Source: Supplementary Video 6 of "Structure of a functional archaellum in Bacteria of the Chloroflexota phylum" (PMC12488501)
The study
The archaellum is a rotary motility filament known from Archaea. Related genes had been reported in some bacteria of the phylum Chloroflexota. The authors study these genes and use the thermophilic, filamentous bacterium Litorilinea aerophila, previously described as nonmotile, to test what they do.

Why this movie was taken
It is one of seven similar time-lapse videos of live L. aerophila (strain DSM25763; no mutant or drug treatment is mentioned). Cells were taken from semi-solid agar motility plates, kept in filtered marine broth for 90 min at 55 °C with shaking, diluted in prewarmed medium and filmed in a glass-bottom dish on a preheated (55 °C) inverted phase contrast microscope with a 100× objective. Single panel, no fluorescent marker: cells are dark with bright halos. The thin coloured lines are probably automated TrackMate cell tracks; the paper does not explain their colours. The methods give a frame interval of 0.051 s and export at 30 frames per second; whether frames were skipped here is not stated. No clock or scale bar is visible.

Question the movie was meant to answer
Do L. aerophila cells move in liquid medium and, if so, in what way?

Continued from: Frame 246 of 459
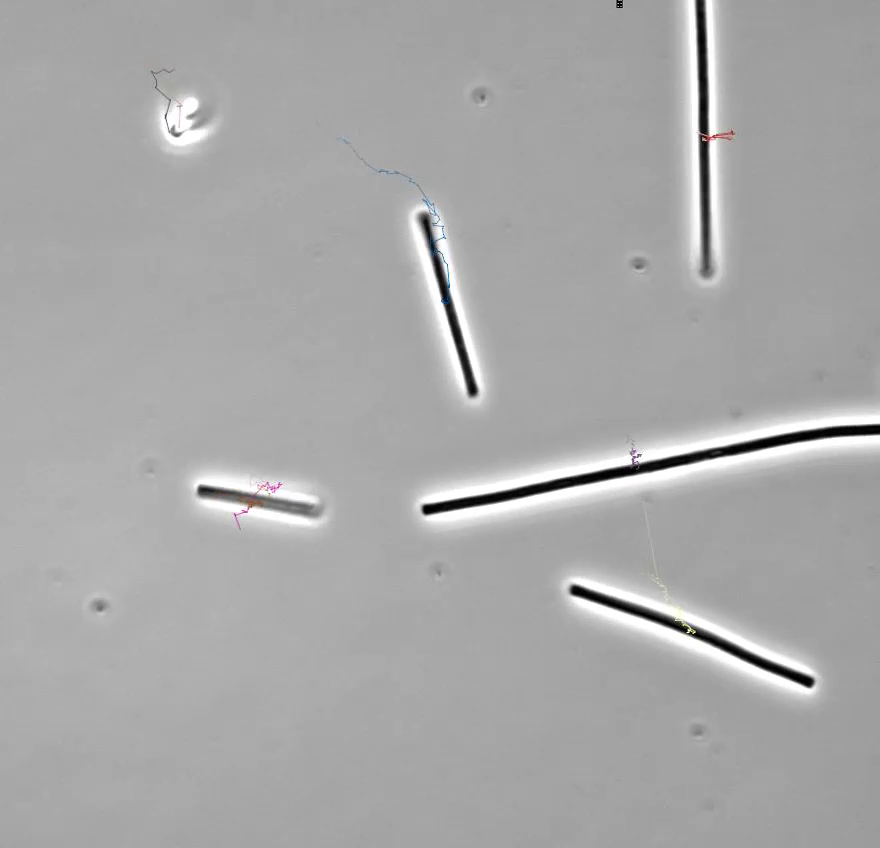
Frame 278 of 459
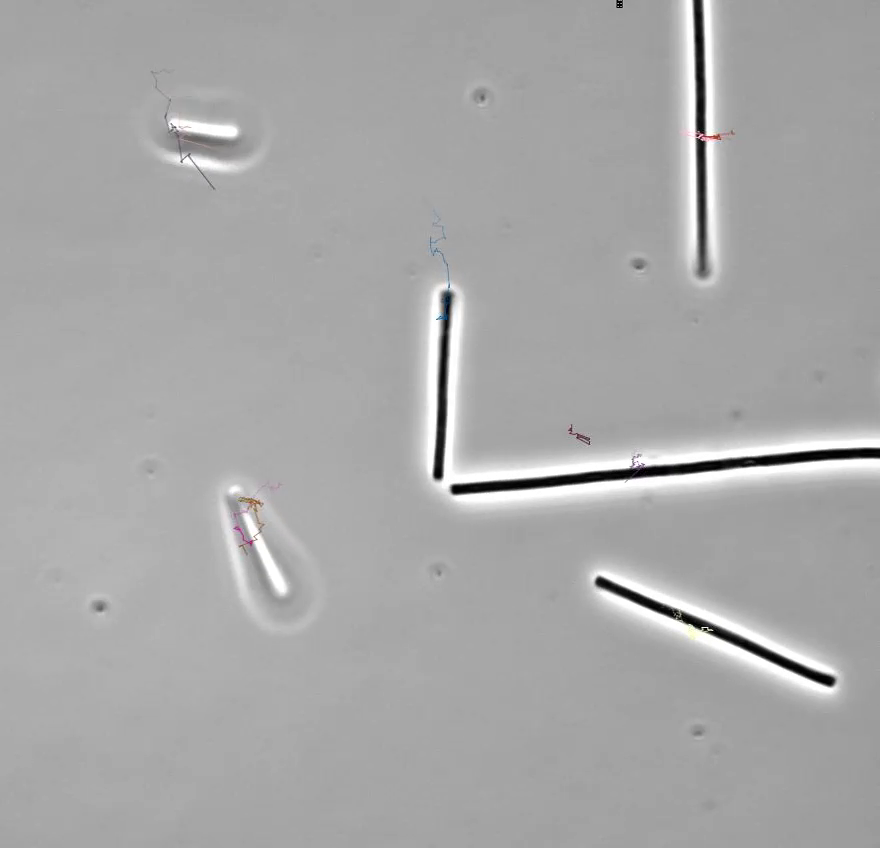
The candidate swimmer keeps up its directed run, which strengthens the case for archaellum thrust by its persistence rather than by any gain in speed. It advances by over 40% of its length, close to its axis and at a fairly even pace no faster than before, then slows as its leading end closes on the free tip of the longest filament. Contact, hydrodynamic resistance or chance could explain the slowing. It also swings about 20 degrees, mostly midway, and its course turns with it. The upper-right filament stays nearly still, but the central short one shifts about half as far in a similar direction, so local flow may contribute.

The longest filament withdraws along its axis mainly before the lower one slips, so their similar displacements are not simply synchronous drift. The lower filament's bend again comes and goes.

Both short filaments tumble in depth; the central one turns about 55 degrees, with one reversal. They look bright even when elongated, so brightness shows defocus, and only compactness suggests an end-on filament.

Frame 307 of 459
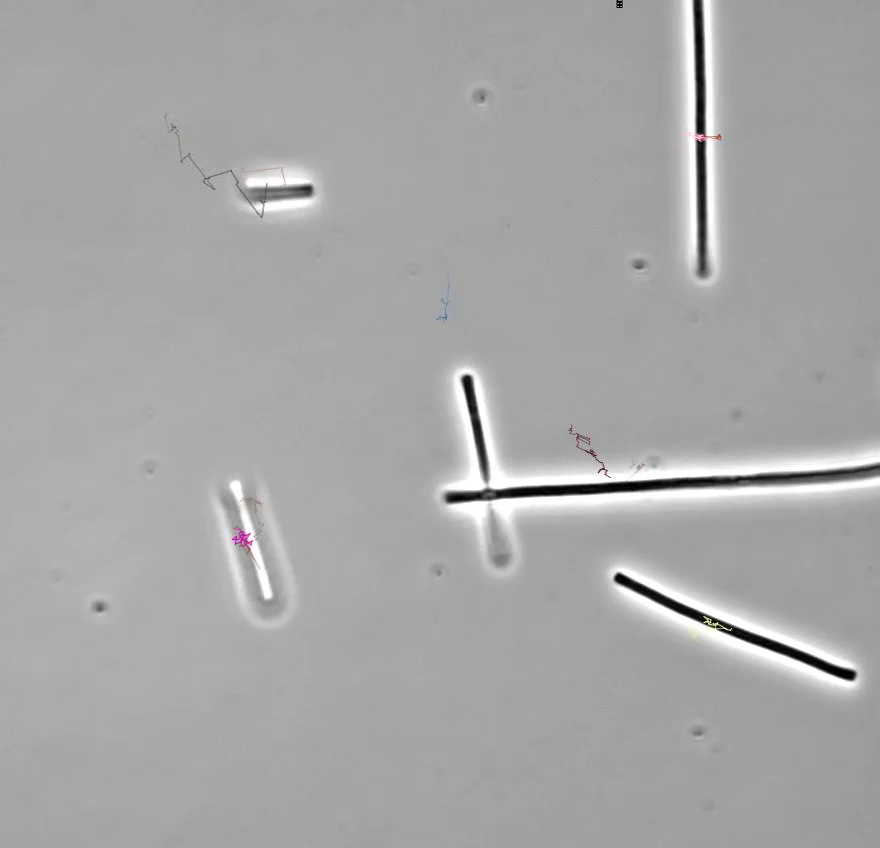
The candidate swimmer advances by another half of its length, close to its own axis, as expected of a rod driven by a polar archaellum, and its pace matches that of earlier intervals. In L. aerophila, later electron microscopy placed the archaellum at a cell pole (PMC13319060). Its leading end blurs and slides across the longest filament's tip while its trailing end stays nearer focus. It has therefore pitched to another depth, over or under, and the two cross without visibly snagging. That weakens my suggestion that contact caused the earlier slowing. The advance is fairly sustained and pauses only at the end, during a net turn of about 14 degrees.

The longest filament moves much less, the lower one slips a short way along its axis, mostly late, and the upper-right one stays almost still. The central short one swings about 40 degrees, with reversals, almost on the spot. One uniform current cannot produce this. But the upper short filament travels a similar distance on a roughly similar diagonal, tumbling through an end-on pose before refocusing, so local flow remains a rival explanation.

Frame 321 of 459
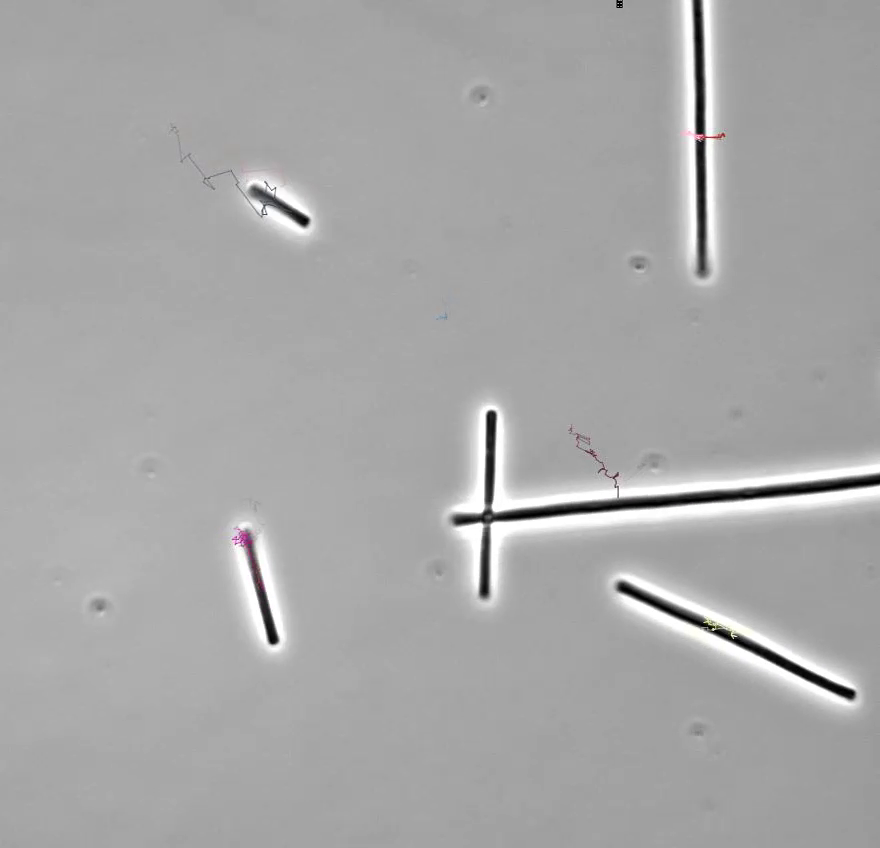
The candidate swimmer keeps its pace in this shorter interval, although shared drift accounts for part of its motion. It moves about a fifth of its length along its axis, mostly in the second half, but the longest filament's tip shifts the same way by over half that distance. Relative to that filament it slides past by only about a tenth of its length, too little on its own to tell archaellum thrust from Brownian jitter. The lower filament and both short ones also shift broadly this way. The upper-right filament stays still, so the flow is uneven or that filament is held.

The swimmer's forward end sharpens as the rod levels, while its axis swings by more than ten degrees. Both crossing filaments are now in focus, so they lie close in depth; contact or hydrodynamic coupling, which I had downplayed, becomes plausible again.

The central short filament comes into focus and moves farthest, roughly 40% of its length along its rocking axis, mostly early. Archaellum thrust could add to drift there, but Brownian motion of so short a rod could too. The upper short one swings by about 60 degrees, then partly back, which needs no motor.

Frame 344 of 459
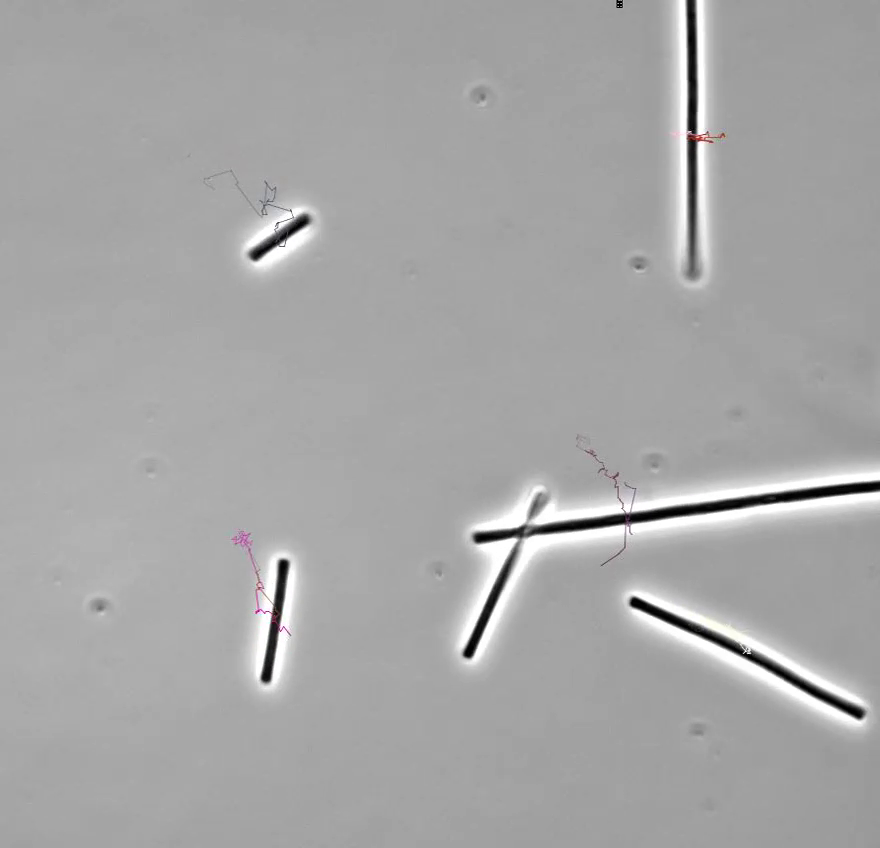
The candidate swimmer now gives clearer evidence of its own propulsion, because it slides past its nearest neighbour. It travels about 40% of its length, roughly twice as far as any other filament here. Even after subtracting the drift of the longest filament's tip, about 30% of its length remains, almost along its axis, as archaellum thrust would produce. It advances in most of the interval, with a pause before a late spurt. The crossing point shifts toward its trailing end, which tilts out of focus while the leading end stays sharp. The rod therefore pitches and slips past without visibly dragging its neighbour, so any contact is weak. Its 22-degree net turn comes mostly late.

Flow is not excluded: both short filaments and the lower one also shift this way, and a long filament averages flow over its length, so it is an imperfect local drift control. The two short filaments still rock and tilt in depth, which needs no motor.

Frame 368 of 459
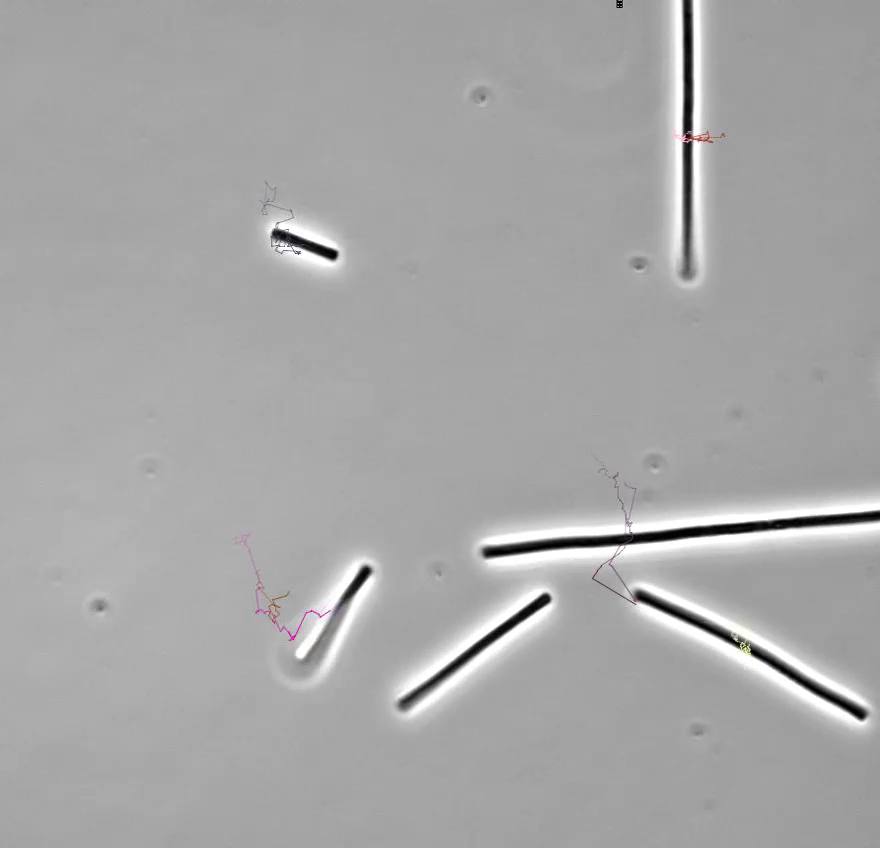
The candidate swimmer passes completely clear of the longest filament, the strongest support so far for its own propulsion, as a polar archaellum could provide. It advances by about 45% of its length, nearly all along its axis. Subtracting the longest filament's broadside shift still leaves over a third. It moves little at first, goes fastest midway as its trailing end sharpens and leaves the crossing, then slows.

Half of its 29-degree turn comes in that fastest step. Release from contact or hydrodynamic coupling could explain this, so the crossing may have constrained its orientation more than I suggested; a change in thrust direction could too.

The lower filament rocks and returns with little net shift, and the central short one moves the opposite way across the field by half its length, mostly late. It swings nearly 60 degrees, then partly back, while tilted out of focus. Shared drift therefore cannot explain the swimmer, though local flow at different depths remains possible. The upper short filament turns over 50 degrees, mostly in one step, which Brownian rotation could produce.

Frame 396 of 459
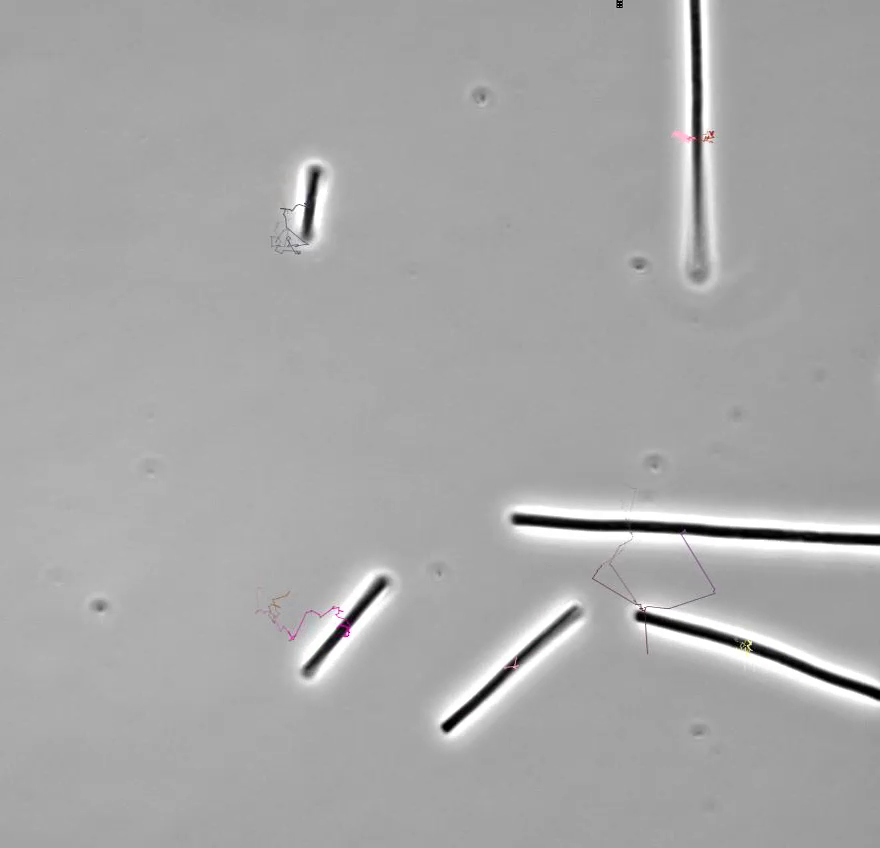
The candidate swimmer's long run stops here: after many intervals of advance at a fairly steady pace, its progress along its axis falls to nothing. Any archaellum thrust has therefore switched off or is no longer effective. The rod moves about a quarter of its length, but mostly broadside and slightly backward, which thrust along the axis would not produce. Jitter of the size seen before cannot by itself cancel a run at the earlier pace for this long. The other filaments also shift partly this way across the field, so drift probably explains much of the motion. The broadside shift comes early, with a 14-degree turn. Its leading end then holds nearly still while the trailing end swings back and tilts out of focus. That pivoting could reflect transient contact with the glass, thrust opposing drift, or chance.

The longest filament turns steadily by about 9 degrees, while the lower one turns about as far in the opposite sense, mostly late, as its S-shape becomes clearer. Straining flow or coupling could do both. The upper short filament swings over 100 degrees abruptly, then partly back, whereas the central one only rocks. Such erratic turning fits Brownian rotation and needs no motor.

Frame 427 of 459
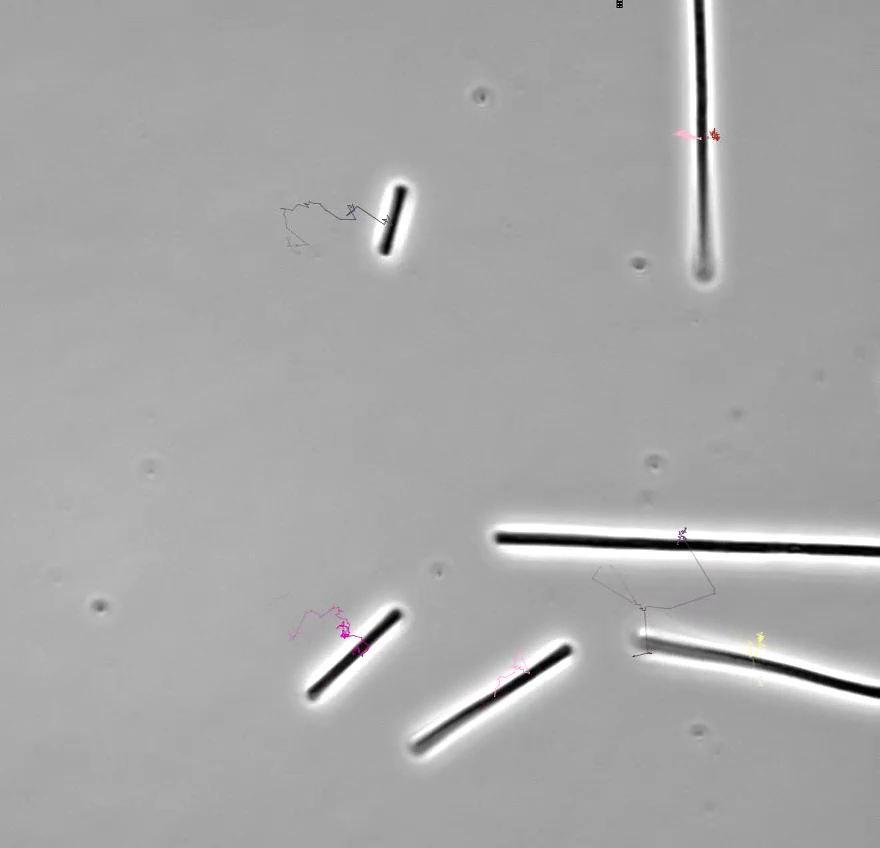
The candidate swimmer may edge forward again, but no renewed run is established. It first slips backward by just over a tenth of its length, then moves forward, leading end first, by about 30%, for a net gain of about 16%. A rod of this size wanders by a tenth or more of its length along its axis over this many frames, and its average pace is only about a third of that during its long run. So renewed archaellum thrust, drift and Brownian motion all remain possible. A late 9-degree turn accompanies blurring of its trailing, then leading, end, so the rod pitches. Archaella in Archaea can reverse rotation (PMC6718144), but drift or jitter could equally explain so small a backward slip.

The longest filament's tip shifts partly the same way during the forward movement, so drift supplies some of it. The upper short filament moves the opposite way across the field by about 1.3 body lengths, mainly broadside while steeply tilted, before refocusing. One uniform current cannot do both, though depth-dependent flow could.

The central short filament swings over 20 degrees, then partly back; the lower one rocks while its tip abruptly leaves focus. Neither motion requires a motor.

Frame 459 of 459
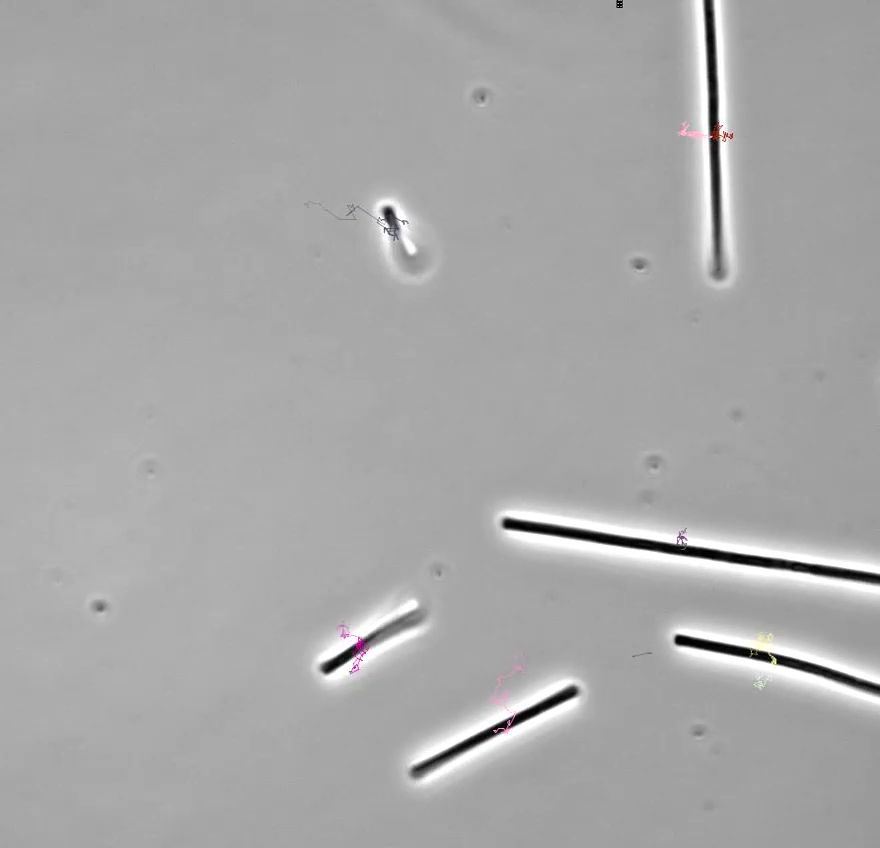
The candidate swimmer makes no clear run as the movie ends, so any archaellum thrust is off, too weak or masked by drift. Its net shift is under a fifth of its length, mostly broadside. It slips backward by up to a tenth of its length, then regains slightly more, while its axis rocks and ends about 7 degrees away. The lower filament's tip withdraws during much of that backward slip, so drift is a simpler explanation than motor reversal.

The longest filament turns about 7 degrees, mostly before mid-interval. The central short one swings 25 degrees early while tilting out of focus, then partly returns; the upper one tips steeply. Brownian rotation could explain the short ones.

Overall, these filaments are freely suspended, and one advanced end-first past its neighbours for much of the movie, its course following its axis as that axis turned, before it stopped. That favours one sustained swim followed by a halt, although uneven flow is not excluded. An archaellum was never visible, so linking it to the movement would need a nonmotile control, such as a mutant or de-energised cells.

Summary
L. aerophila filaments behave here as stiff rods suspended in warm liquid. Until about frame 119 they turn, tilt and shift sideways, as flow and Brownian motion can explain.

By frame 143 a mid-length filament has entered end-first. It advances along its axis at a fairly steady pace, about 1.6% of its length per frame, until frame 368, covering over three lengths between frames 163 and 368 with little net sideways slip. Its course follows its axis through turns of tens of degrees. Around frames 278–368 it crosses the longest filament and clears it. Axial progress then nearly stops. Neighbours drift broadly the same way at roughly a fifth to two fifths of its speed, so flow adds to its progress.

Filament widths compared with scaled sister films put the swimmer near 16 µm long, so it advances about 0.25 µm per frame. Real time is uncertain: at 0.051 s per frame the movie lasts 23 s, but random turning and jitter are then about three to six times too large for Brownian rods at 55 °C. Frames may have been skipped, giving a slower swim of about 1 µm/s.

A rotating archaellum could supply such axial thrust. Later microscopy placed it at a cell pole of this species (PMC13319060), but it is too thin to see here, so that link is inferred.

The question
The movie answers partly. The filaments certainly move in liquid, and one probably swims. The best evidence is that its advance stays axial while its heading changes (frames 163–368), including sliding lengthwise past the longest filament. Its mode is one sustained end-first run with pitching and turning, then a halt (frames 368–459). Pauses within the run are no larger than the jitter of a filament that does not advance, so intermittent thrust is not shown.

The other filaments mostly tumble, rock or drift, and their turning falls with length as for passive rods. Tilting through the focal plane argues against surface gliding for the short ones. Uneven flow remains possible because nothing suspended tracks the local current at each depth. In Supplementary Video 1, some filaments move axially at similar rates per frame, but drift was not subtracted there. The movie cannot show that archaella cause the motion.

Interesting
1. The candidate swimmer leads with the same end throughout its run, then all but stops while still suspended. Its motor may have paused, or a favourable current may have ended. Confidence is moderate that it stopped, low about why. It turned one way while entering and the other way later, by amounts Brownian rotation can produce, so no steady circling near a surface is shown. Label archaella fluorescently and track many filaments at known heights.

2. The lower filament's S-shape repeatedly straightens and returns. A gently helical body may be rolling, perhaps counter-rotating against a motor, or the chain may flex. Rolling is moderately likely; a motor cause is a guess. Attach beads or image in three dimensions, with and without an uncoupler that drains cell energy.

3. The upper-right filament's visible end sways sideways but hardly moves along its axis throughout. Its unseen part may be stuck to glass or to other cells, so motile and attached filaments may coexist. Confidence is moderate that it is held. Film a wider field, apply gentle flow and compare archaellum expression between attached and free filaments.

